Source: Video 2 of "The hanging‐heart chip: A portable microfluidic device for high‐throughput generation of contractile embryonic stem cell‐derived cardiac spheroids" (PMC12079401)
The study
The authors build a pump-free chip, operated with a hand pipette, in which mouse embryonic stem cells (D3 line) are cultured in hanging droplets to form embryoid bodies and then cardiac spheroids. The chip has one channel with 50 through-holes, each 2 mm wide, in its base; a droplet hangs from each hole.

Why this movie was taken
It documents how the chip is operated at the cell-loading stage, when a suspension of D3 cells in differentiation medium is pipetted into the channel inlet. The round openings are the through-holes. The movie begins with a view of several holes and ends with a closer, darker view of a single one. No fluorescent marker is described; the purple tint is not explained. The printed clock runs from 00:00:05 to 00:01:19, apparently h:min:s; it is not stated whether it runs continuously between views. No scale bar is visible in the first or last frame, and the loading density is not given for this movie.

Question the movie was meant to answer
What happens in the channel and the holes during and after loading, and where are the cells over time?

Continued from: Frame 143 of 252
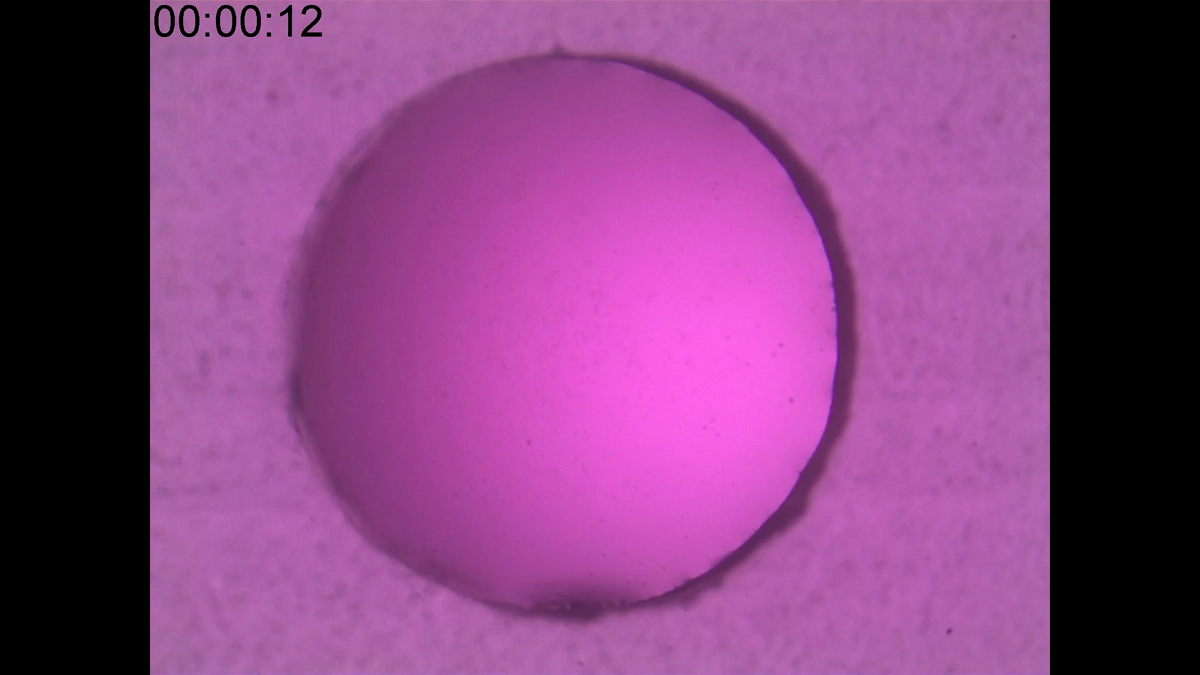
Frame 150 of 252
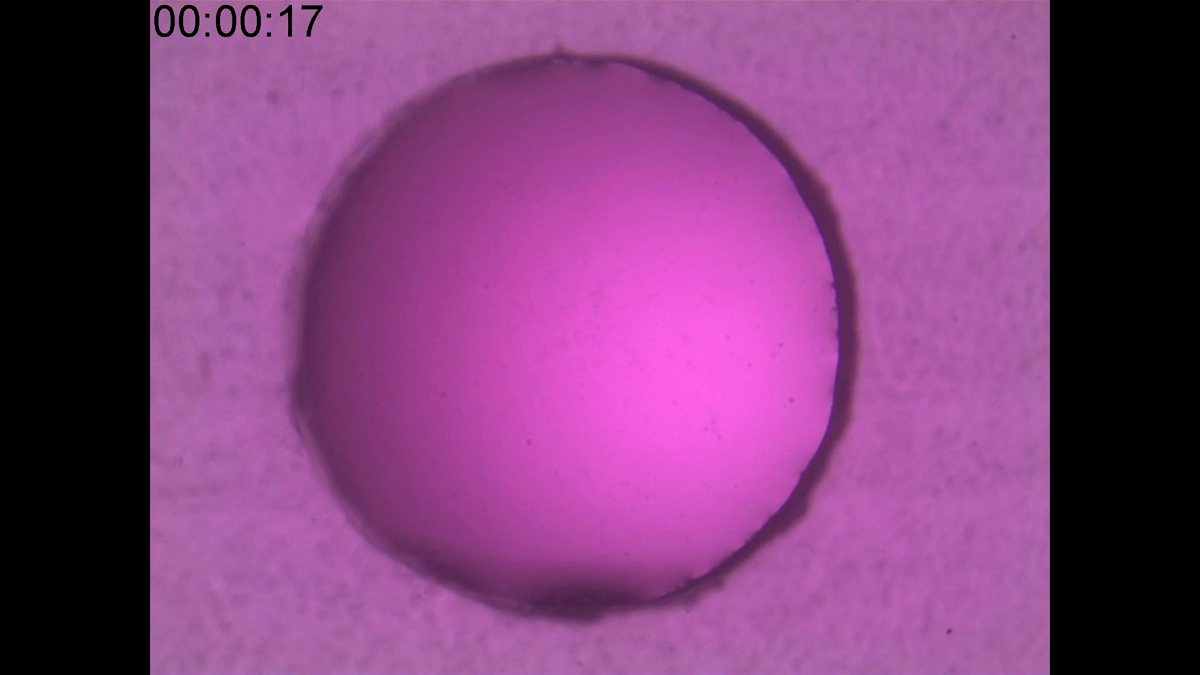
The droplet bulges quickly, then stops deepening and begins to relax slightly, as expected if a pulse of wash liquid raises the channel pressure and then spreads to the outlet and neighbouring droplets. The lens-like shading and the dark band at the rim strengthen mostly between 12 and 13 s, hold until about 16 s, and ease a little by 17 s. The dark patch grows and shrinks in step with this shading and never crosses the hole, so it is probably a steep part of the meniscus rather than an arriving air-liquid front.

The stem cells stay only faintly visible as mottling near the middle, with no sign of streaming toward the rim. They are probably still resting on the lowered surface, out of focus, although slow or dispersed losses would be missed. The coarse specks again stay fixed while the surface moves, which fits debris outside the droplet. Neither cell retention nor early adhesion can be judged until the layer comes back into focus.

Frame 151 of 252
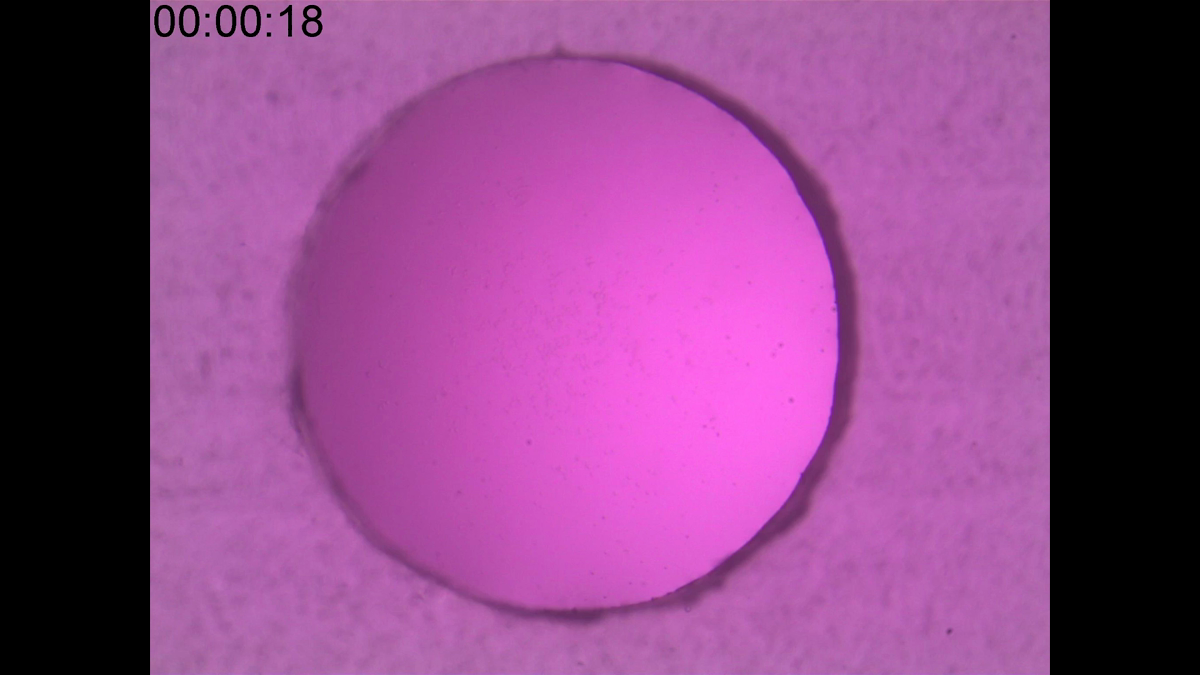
The droplet's lower surface relaxes abruptly, most likely because the wash pulse has passed and channel pressure is falling as liquid drains to the outlet or is withdrawn. Within one second the lens-like shading lightens much more than the slight easing before it, and the dark patch at the rim disappears, supporting its reading as a steep meniscus. Some shading persists, so the surface is probably not yet flat.

The stem cells come back into view as the surface relaxes, again as a loose scatter around the middle of the hole. Cells lifted into the liquid would sink only a few micrometres in this second, too little to rebuild the layer. Many were therefore probably resting on the interface throughout and moved out of and back into focus with it. This weakens the idea that the wash dispersed them, although the faint specks cannot be counted to exclude losses. The cells remain spaced apart, so their retention needs no cadherin adhesion; staying low in the droplet, sheltered from channel flow, could suffice.

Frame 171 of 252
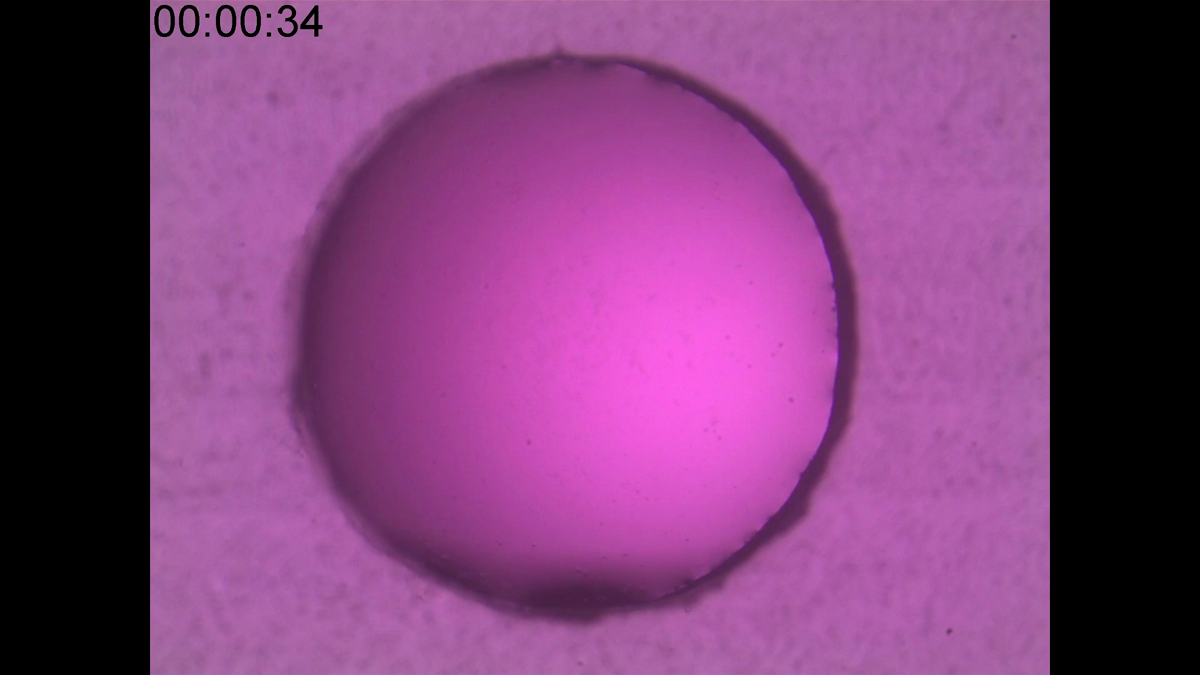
The droplet completes one wash cycle and starts another, and the stem cells come through the first still gathered on its lower surface. The surface flattens fully by 20 s and stays flat to 26 s, and the loose central layer returns to focus in much the same place and at a similar density. Cells swept into the liquid could sink only tens of micrometres in those seconds, so this strengthens the case that most rode the interface down and back. Small losses would still escape notice.

From 28 s the droplet bends again, deepening strongly by 32 to 34 s, most likely as a second pulse of liquid enters the channel. The dark patch reappears at the same rim site, as expected of a local steep meniscus set by the hole's edge. The central cells blur again, as do some outlying specks, which may therefore be cells or clumps on the interface too.

While the surface was flat, the cells neither drifted together nor compacted, so the movie still shows retention, not aggregation.

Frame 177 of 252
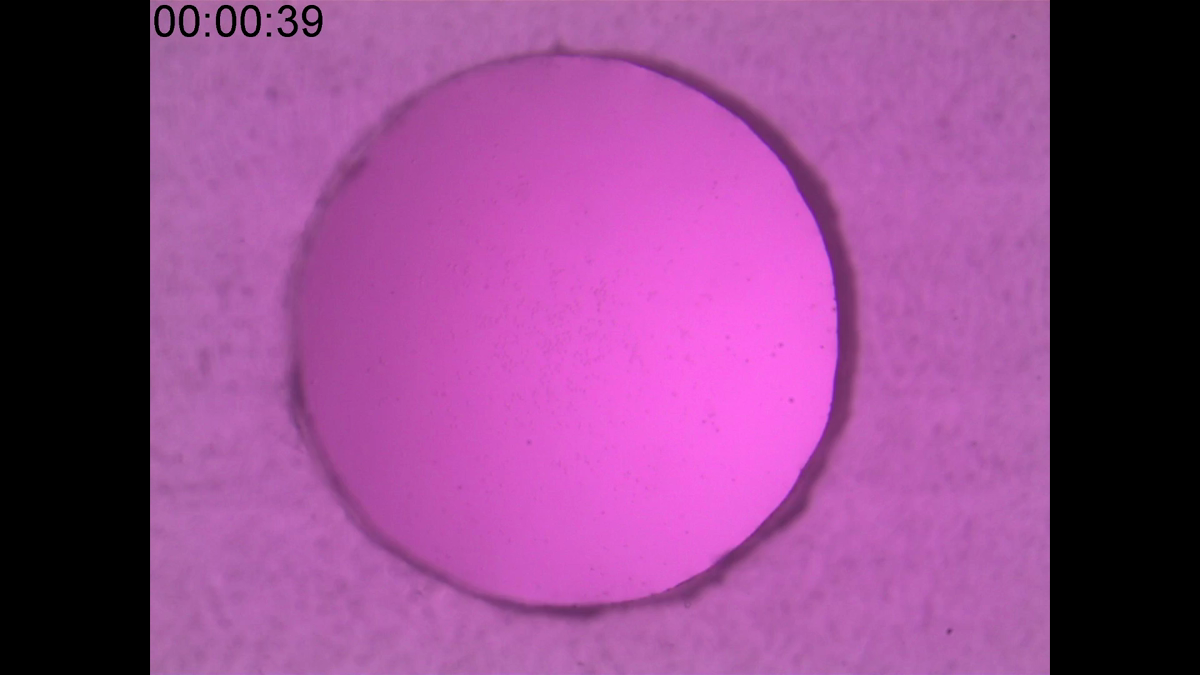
The droplet relaxes from its second wash pulse, and the stem cells again come through it in a loose central layer. The surface stays strongly bent until about 36 s, then lens-like shading fades over the next two to three seconds and the dark patch vanishes from the rim. The solid floor barely changes brightness, so this is a change in the liquid's shape, most likely from falling channel pressure. Some shading remains at 39 s, so flattening is probably incomplete. The liquid edge stays at the rim, as expected if it is pinned there and only its curvature responds.

The fine specks sharpen as the surface relaxes, centred much where they were before the pulse. Resettling is too slow to explain this, so a second reversible excursion strengthens the idea that the cells ride the interface, probably sheltered from channel flow. Neither clear loss nor tighter clustering is visible, though small losses would be missed and adhesion remains untested.

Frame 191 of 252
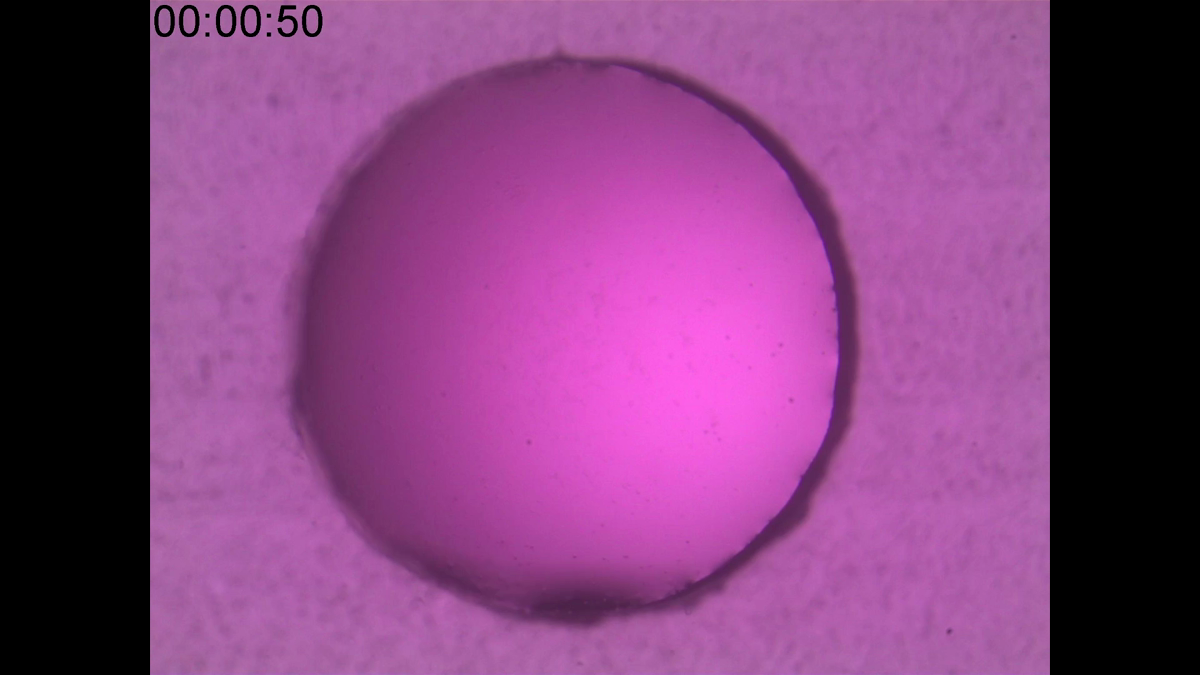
The droplet completes its second wash cycle and enters a third, with the stem cells again retained as a loose central layer between pulses. The surface looks flat at 40 to 44 s, begins to bend by 46 s and is strongly curved by 48 to 50 s, when the dark patch returns at the same rim site. Bending has now begun about every 18 s, a regularity that fits repeated hand pipetting better than evaporation or drift.

The cells stay legible through the mild bend at 46 s and blur only as it deepens, as expected if they ride the interface beyond the focal depth. Some isolated specks outside the central group fade with them, while nearby ones stay sharp, which helps separate probable cells on the interface from fixed debris.

Across the flat phase the cells keep their spacing, so two cycles have neither clearly depleted nor compacted them. The floor between holes shows no visible clearing, but stranded cells there would be hard to resolve.

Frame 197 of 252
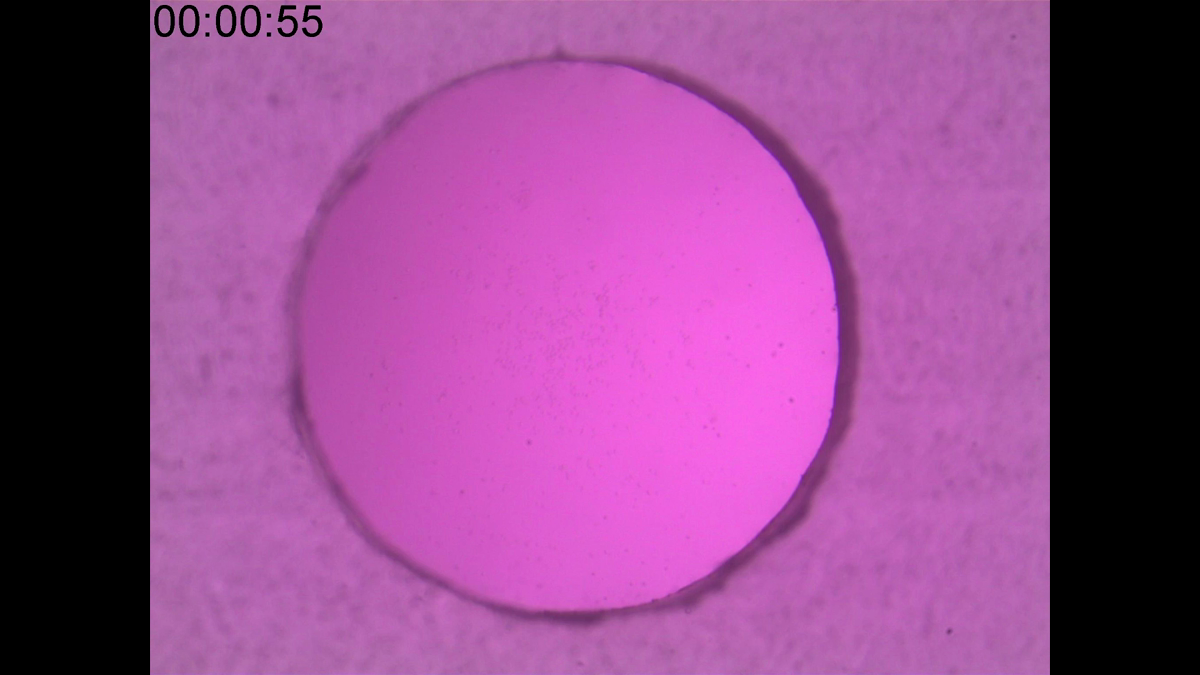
The droplet relaxes from its third wash pulse, and its stem cells again return with the liquid surface as a loose layer. Curvature holds or deepens slightly to 52 s, eases through 54 s, then falls sharply by 55 s as the rim's dark patch disappears, probably because channel pressure drops. For a surface pinned at a 2 mm rim, a change of only a few millimetres of water pressure should move the lowest point by one to three tenths of a millimetre, so gentle pipetting could cause this swing.

The central cells stay blurred at 54 s, although the surface has partly relaxed, and sharpen only with the last, fast step. This fits a layer carried back into a shallow focal depth. Slight shading at 55 s suggests some curvature remains. The cells occupy much the same central area, without obvious loss or compaction; a third recovery supports retention, but does not show adhesion.

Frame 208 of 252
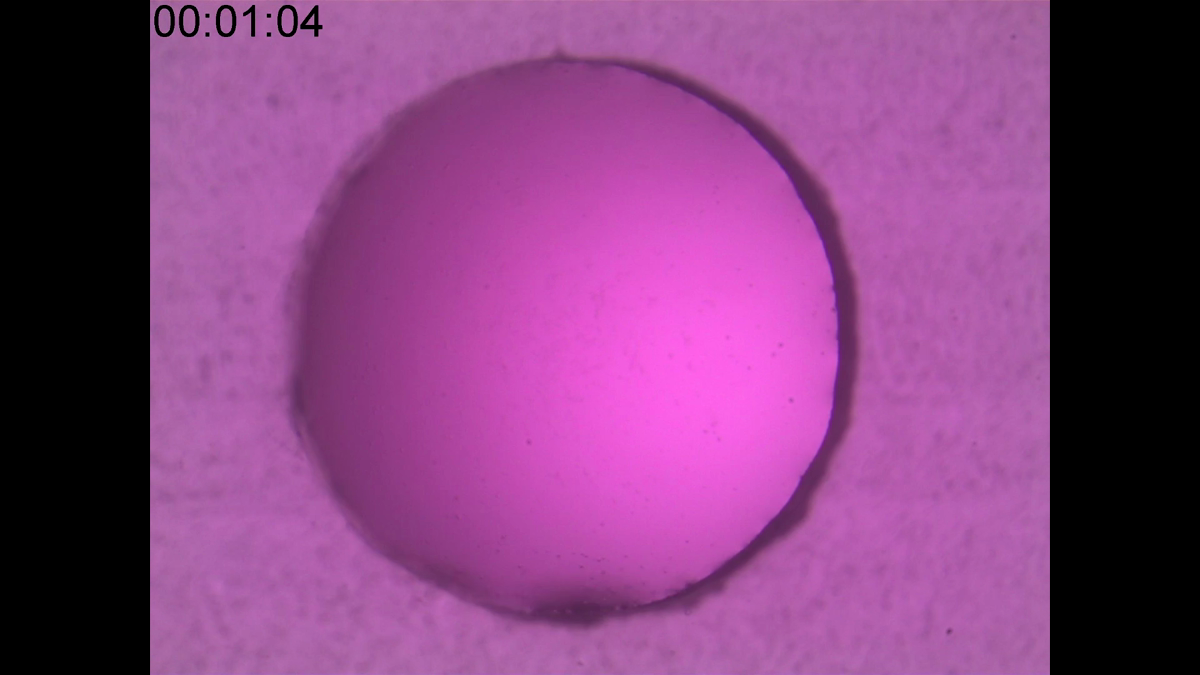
The droplet completes its third wash cycle and enters a fourth, and the stem cells again hold their loose layer between pulses. The surface looks flat from 56 to 60 s, begins bending within the 60th second and is strongly curved by 62 to 64 s, when the steep meniscus returns at the usual rim site. This onset comes about 14 s after the last, not 18 s. Such irregular timing fits hand-delivered pulses.

While the surface was flat, the central cells and the small group beyond them kept their spacing, without visible drift, clear loss or compaction. They soften at mild curvature and are only faint mottling by 64 s, consistent with riding the interface out of focus. An isolated speck toward the shaded side fades too, so it is probably also on the interface.

Beside the steep meniscus, several dark specks now stand out that were not there at similar curvature in the first two pulses. They may be cells or debris that the wash has carried to this edge of the hole, perhaps off the solid floor, but their origin is not seen.

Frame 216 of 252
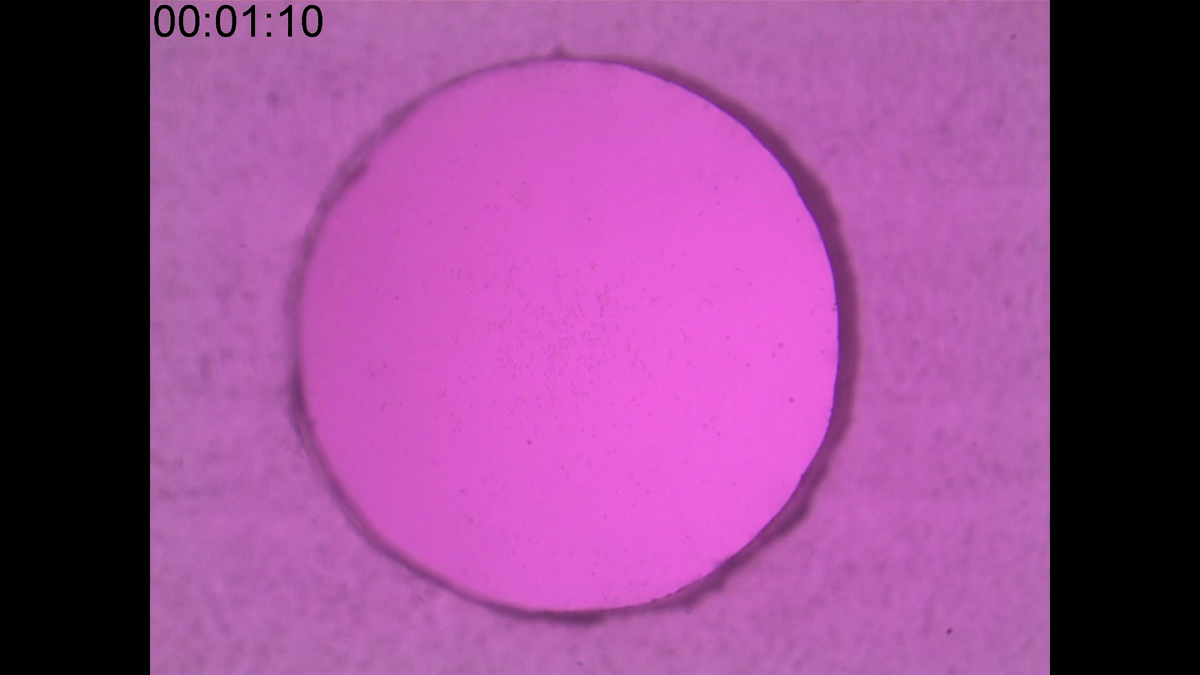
The droplet relaxes from its fourth wash pulse, and the stem cells return with its lower surface, still as a loose layer around the middle of the hole. Curvature deepens further to 66 to 67 s, eases slightly at 68 s, then collapses by 69 s and is nearly gone at 70 s. This slow hold and fast release again fits channel pressure falling when pipetted liquid drains or is withdrawn.

The central cells reappear within that fast step, far too soon for resettling, so they most likely rode the interface as before. Repeated cycles have caused no obvious loss or compaction, but adhesion is still untested.

Near the rim's steep meniscus, the specks do the opposite: they are distinct while the surface is bent and faint once it flattens. Curvature probably changes their contrast or focus, but it does not explain their number, which has grown from about five in the first two pulses to ten in the third and fifteen now. The wash is therefore probably delivering material to this edge of the hole, either cells swept from the floor or debris.

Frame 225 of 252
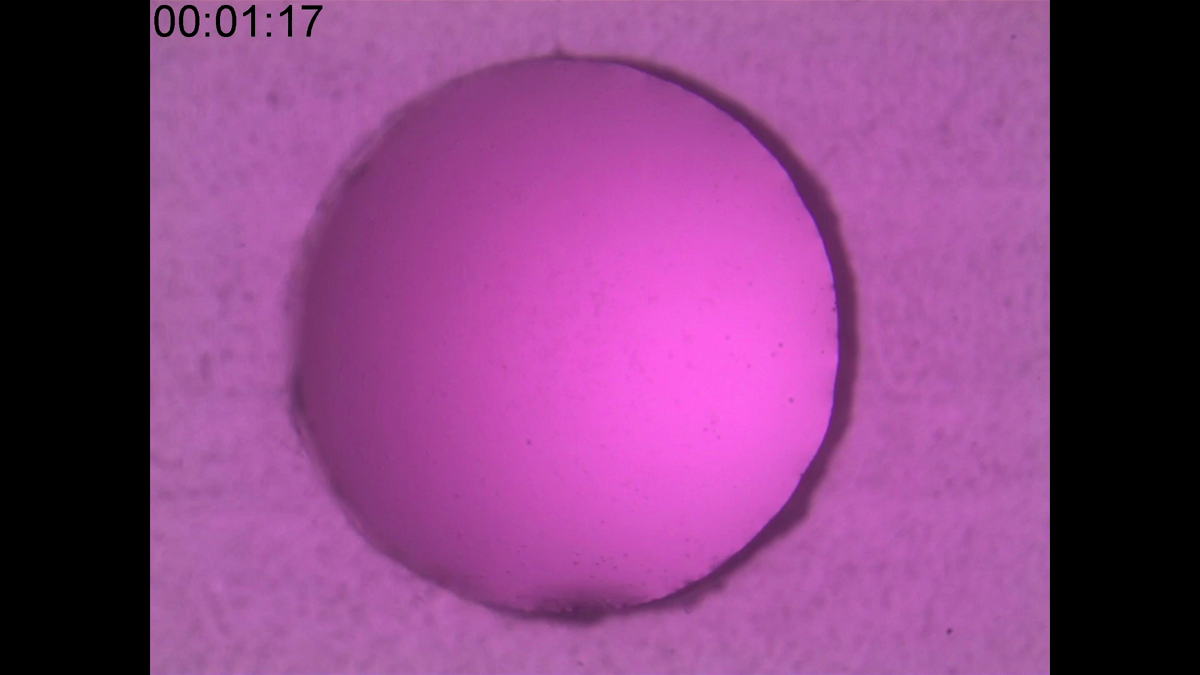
The droplet completes its fourth wash cycle and enters a fifth, with the stem cells still held as a loose layer on its lower surface. The surface is flat from about 72 to 74 s, bends mildly at 75 s and is strongly curved by 77 s, when the steep meniscus returns at its usual rim site. Onset is roughly 15 s after the last, probably one more pipetted pulse.

The central cells keep their spacing while the surface is flat, soften at 76 s and are only mottling at 77 s. A drop of even a tenth of a millimetre in 2 to 3 s would outrun cells sinking at a few micrometres per second, so the descending liquid itself probably carries them. Their pattern spreads by only a few percent as the surface bends, as expected if a small bulge stretches the interface slightly, which would explain why the layer survives each cycle.

The specks near the steep meniscus also return, so they stayed at this edge between pulses and show best when the surface bends. Neither loss of central cells nor aggregation is evident.

